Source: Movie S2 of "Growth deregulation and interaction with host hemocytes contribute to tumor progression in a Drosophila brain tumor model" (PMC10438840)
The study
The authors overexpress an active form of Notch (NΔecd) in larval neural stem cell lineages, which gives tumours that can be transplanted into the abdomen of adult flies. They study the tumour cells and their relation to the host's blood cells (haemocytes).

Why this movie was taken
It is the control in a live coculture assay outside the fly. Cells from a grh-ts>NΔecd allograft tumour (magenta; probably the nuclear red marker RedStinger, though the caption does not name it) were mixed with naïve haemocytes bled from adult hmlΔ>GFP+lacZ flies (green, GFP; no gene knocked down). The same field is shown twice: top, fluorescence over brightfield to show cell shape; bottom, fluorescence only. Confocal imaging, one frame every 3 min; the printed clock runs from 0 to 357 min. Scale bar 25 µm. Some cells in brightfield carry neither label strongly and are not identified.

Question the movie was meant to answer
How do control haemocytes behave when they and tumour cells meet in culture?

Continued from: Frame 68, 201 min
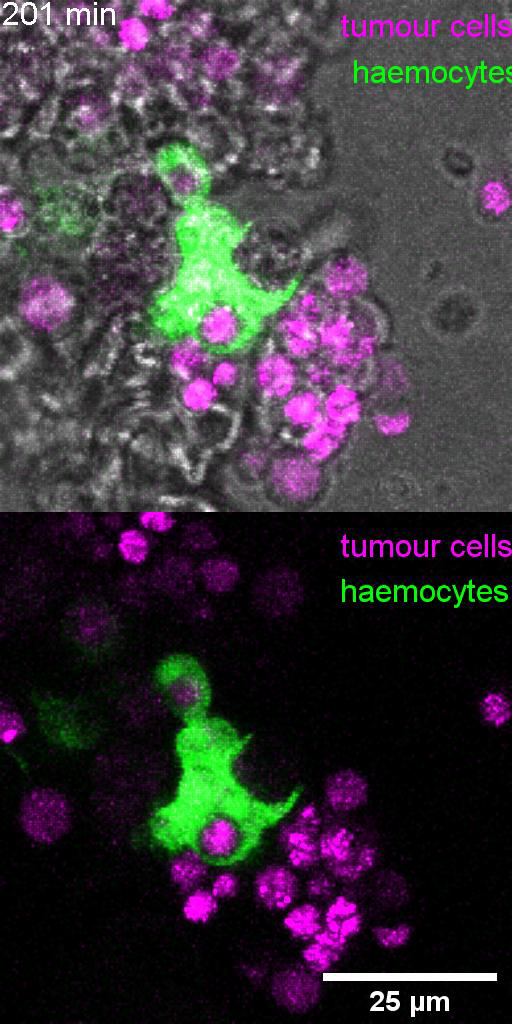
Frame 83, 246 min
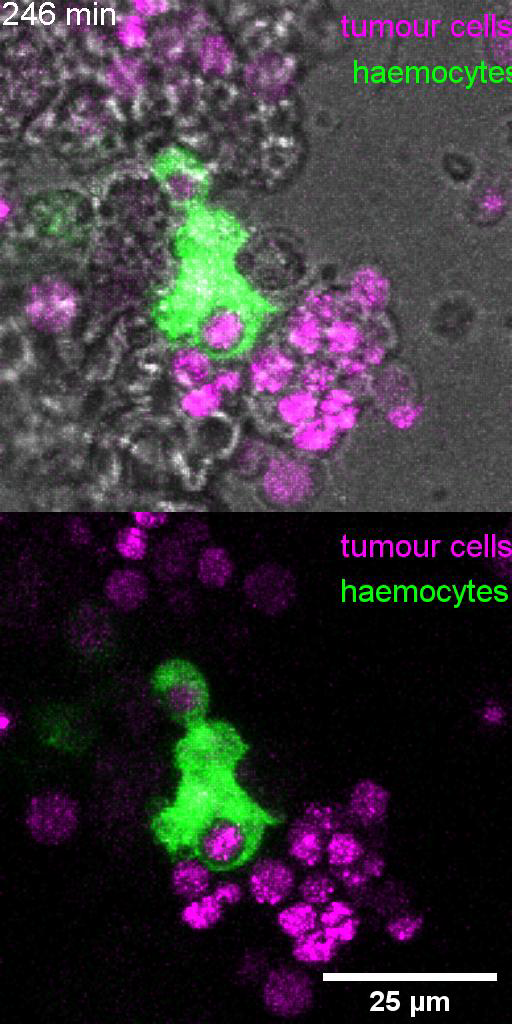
The largest haemocyte keeps its concave flank against the unlabelled granular cell while the arms at its edges cycle. The long lower arm is still extended at 210–219 min and gone by 222, and the upper flank spike shortens over the same minutes. Neither loss lasts: the lower arm is back at 225 and 231 min, and the spike at 228 and 237. So the embrace is neither abandoned nor advanced, and 3–6 min cycles of extension and withdrawal fit actin-driven probing that does not mature into a firm, advancing cup. The wide-cup idea at 201 min now looks unlikely.

The first meal stays within a continuous GFP rim and dark gap about 213 min after enclosure, supporting a stable phagosome. By 240–246 min its marker is less round and concentrated in a bright streak, but the space around it is no wider and the total marker has hardly changed, so rotation or focus is likelier than breakdown.

The upper haemocyte's thin GFP rim stays around its clumped body, dimly. The clumped tumour bodies below and beside the largest haemocyte remain uncaptured, so a nearby supply of abnormal nuclei still does not prompt another visible uptake by it.

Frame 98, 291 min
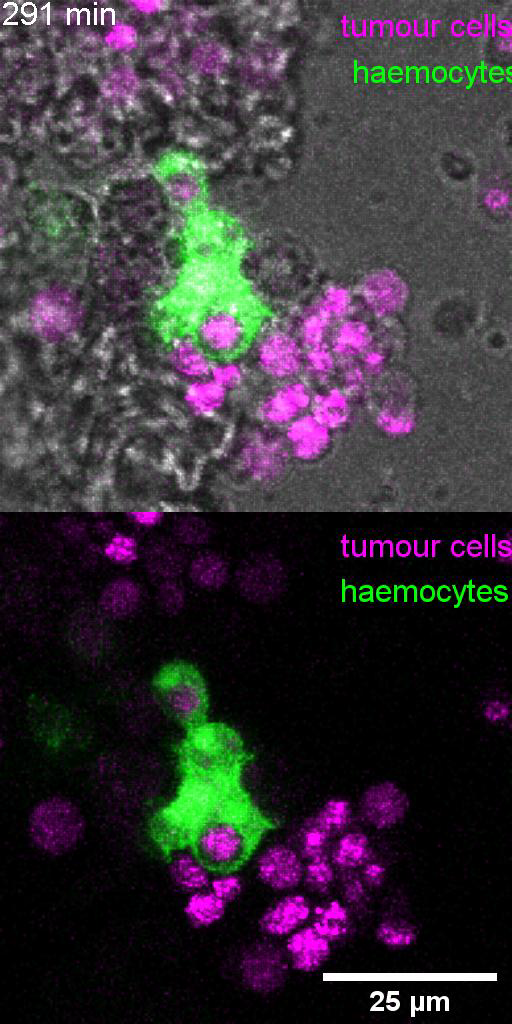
The largest haemocyte goes through further probing cycles without gaining a second meal from the clump. At 249 min a thin side arm several micrometres long reaches out between the unlabelled granular cell and the clump, and it is gone by 252. The side point lengthens again at 264 min, and at 270 a thin upper process arches over the granular cell while the side point is out. Both are gone by 273 min and short points return from about 282. Extension and withdrawal within 3 min fit actin-driven exploration without firm adhesion, as in the earlier failed embrace.

The first meal still carries mottled marker about 258 min after enclosure, inside a dark gap and GFP rim. It is round again from 252 min, so the streak at 246 min was probably rotation or focus, not breakdown.

In the haemocyte's upper part, a round, GFP-poor zone with faint tumour signal becomes clearer by 291 min. It could be a second phagosome, but its uptake was not seen, and the cell's own nucleus or a vacuole is also possible. Above it, GFP still curves around the lobe's faintly marked body, more thinly below. The clump's broken nuclei rearrange passively and remain uncaptured.

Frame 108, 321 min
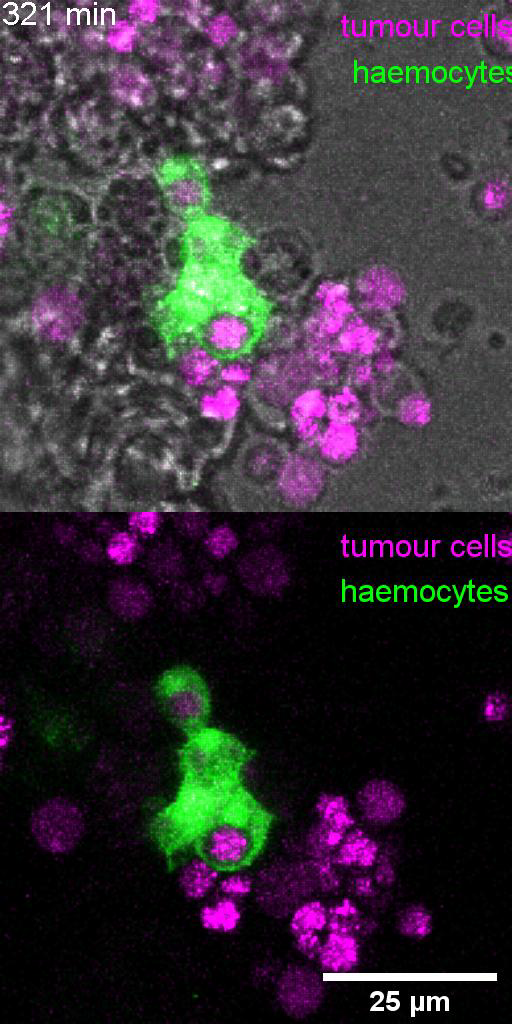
The main change is in a tumour cell, not in the haemocyte. The smooth-nucleated cell at the clump's edge nearest the largest haemocyte keeps its marker in a roughly 6.5 µm nucleus until 306 min. One frame later, at 309 min, the marker has spread, dimmer, through an area about 9-10 µm across, and it fades further by 321 min. A nuclear marker escaping this fast implies loss of the nuclear barrier. Nuclear envelope breakdown at entry into mitosis fits a large neuroblast-like cell, but rupture during death is also possible. Reformed nuclei would favour division. No haemocyte process reaches it.

The haemocyte still probes: its upper spike peaks at 297 min and shortens, while the side point extends at 300, 312 and 318 min and withdraws each time, with no capture.

Its meal keeps its marker 288 min after enclosure, inside the GFP rim and dark gap. In the upper lobe's head, the faintly marked body keeps a steady signal with GFP around about three-quarters of it, so enclosure there is likely, though uptake was never seen directly.

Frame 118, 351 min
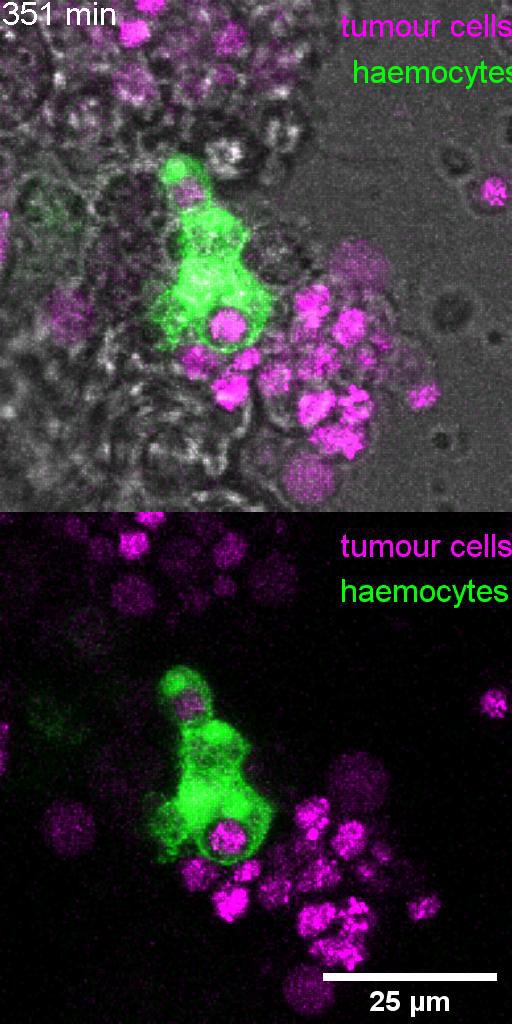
The tumour cell whose marker had spread by 309 min has probably divided. Its diffuse signal thins through 327 min, then gathers from 330, and by 336 two compact bodies lie where the cell had been. The one nearer the haemocyte starts as a small dim spot at 330 min and is about 5 µm across and the brighter of the two by 336. Reforming daughter nuclei would reimport a nuclear marker in this way after 21–27 min of mitosis. Death by rupture now looks less likely, though the second body overlaps nuclei that were already there, so the pairing is uncertain.

A second smooth-nucleated cell, at the clump's outer edge, repeats the first step: its roughly 6.5 µm nucleus is intact at 342 min, but by 345 the marker is dimmer and fills about 9 µm. This suggests another nuclear envelope breakdown, and that some tumour cells still cycle beside dying ones.

The haemocyte intercepts neither. Its side point reaches toward the clump at 330 min, then withdraws and is blunt by 351. The meal remains labelled about 318 min after enclosure, within its GFP rim.

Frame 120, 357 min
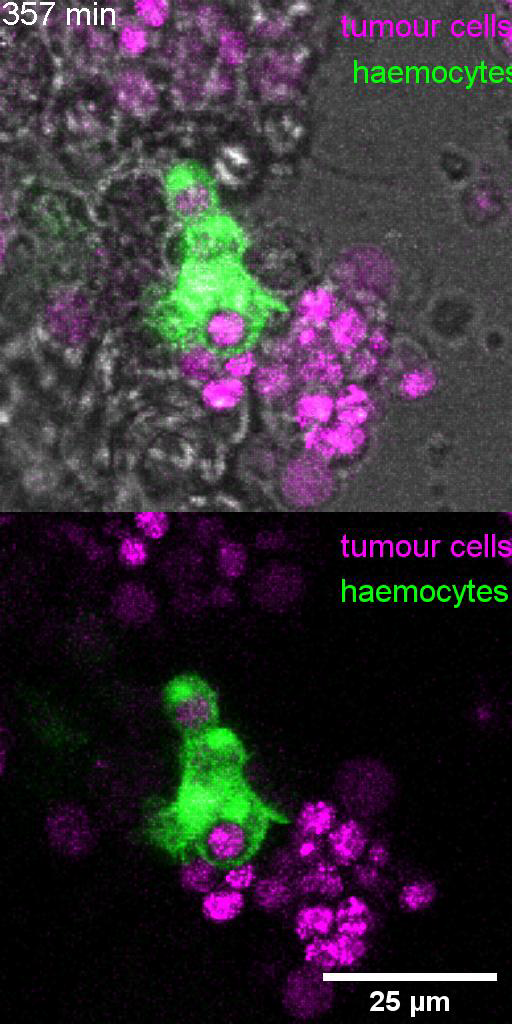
The largest haemocyte is still motile after almost six hours, and the recording ends with another probe rather than a second capture. Its side point, blunt at 351 min and barely sharpened at 354, becomes a thin process of about 3.5 µm by 357 min, stopping just short of a clumped tumour body. Rapid actin-driven extension is likely, but no contact or cup is visible.

Its meal still carries mottled marker 324 min after enclosure, within the dark gap and GFP rim, so breakdown of the marker remains undemonstrated.

The second tumour cell keeps its dim signal spread over about 9 µm, 12 min after the change. This is compatible with mitosis, given the 21–27 min of the first cell, but the movie stops before nuclei could reform.

Overall, this control haemocyte can probably engulf a labelled tumour body, and a second haemocyte and the hooked head probably hold labelled bodies too, but most contacts with tumour cells do not lead to uptake here. Whether that first target was alive at capture stays unresolved.

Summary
Haemocytes, the fly's macrophages, probe neighbours with probably actin-driven protrusions, hold some of them and can wrap them in a phagocytic cup. The largest haemocyte, perhaps two or three cells pressed together, is already touching a small tumour body at 0 min. It advances and withdraws by 12 min, sends a thin lamella around the body from 15 min and closes over it between 27 and 33 min. The body stays inside to 357 min. GFP clears from around it between about 60 and 100 min, and the GFP-free space widens from about 4 to nearly 7 µm by 174 min around a meal that stays about 5 µm, as expected of a phagosome. Marker persists, so digestion is not shown.

A second attached body is almost fully ringed by GFP at 96 min, then disappears by 105 min with uptake unproven. A separate upper haemocyte gains a thin GFP rim around a clumped tumour body from 144 min, nearly complete by about 180 min. The hooked head of the upper lobe, which might be another cell, surrounds most of a faintly marked body. Otherwise the largest haemocyte extends and withdraws processes beside an unlabelled granular cell and the tumour clump, which arrived by drift at 24 min. Many clump nuclei become beaded or broken without engulfment, while one tumour cell probably divides between 309 and 336 min. The other haemocytes dim, perhaps leaving focus.

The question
Partly. Control haemocytes can stay attached to tumour material and probably engulf it: the sequence from 0 to 33 min shows contact, cupping and enclosure, and frames to 357 min show retention. The upper haemocyte's rimmed body (about 162–200 min) and the head's body (from about 90 min) are probably two further enclosed bodies, but their uptake was not seen and the head's body is only faintly labelled. Contact often leads nowhere, since labelled bodies at the lower margin remain outside for hours. The movie does not show whether haemocytes kill tumour cells or only clear dying ones, because the first target's viability is unknown. One field, one focal plane and few haemocytes cannot give a typical rate.

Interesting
First, the meal keeps its nuclear marker for 324 min after enclosure; its summed signal falls by only about a tenth, though the brightest parts are clipped. In adult haemocytes, E. coli reaches Lamp1-positive phagolysosomes by 45 min and is mostly reduced to small fragments (PMC3972680), so maturation may be slow for so large a meal. Alternatively the marker may survive it, since DsRed-derived proteins resist lysosomal acid and proteases (PMC10085801). In the authors' NimC1-knockdown movie a smaller engulfed body loses most of its marker within an hour, so persistence is not inevitable, unless that body left focus. LysoTracker and an acid-sensitive tumour reporter would separate these.

Second, the largest haemocyte leaves adjacent tumour bodies with broken nuclei uneaten. They may lack exposed "eat-me" signals, or one large meal may limit appetite. I am moderately sure of the selectivity, but unseen uptake in depth is possible, above all for the body ringed at 96 min. Annexin V or caspase reporters, z-stacks, Draper knockdown and haemocytes pre-fed with beads would test this.

Third, tumour cells may divide while neighbours deteriorate: nuclear marker spreads at 309 min and two bodies form by 336; another spreads at 345. Division is probable for the first, only possible for the second. Histone and tubulin reporters would confirm it; haemocyte-free and low-light controls would show whether culture or imaging causes the deaths.

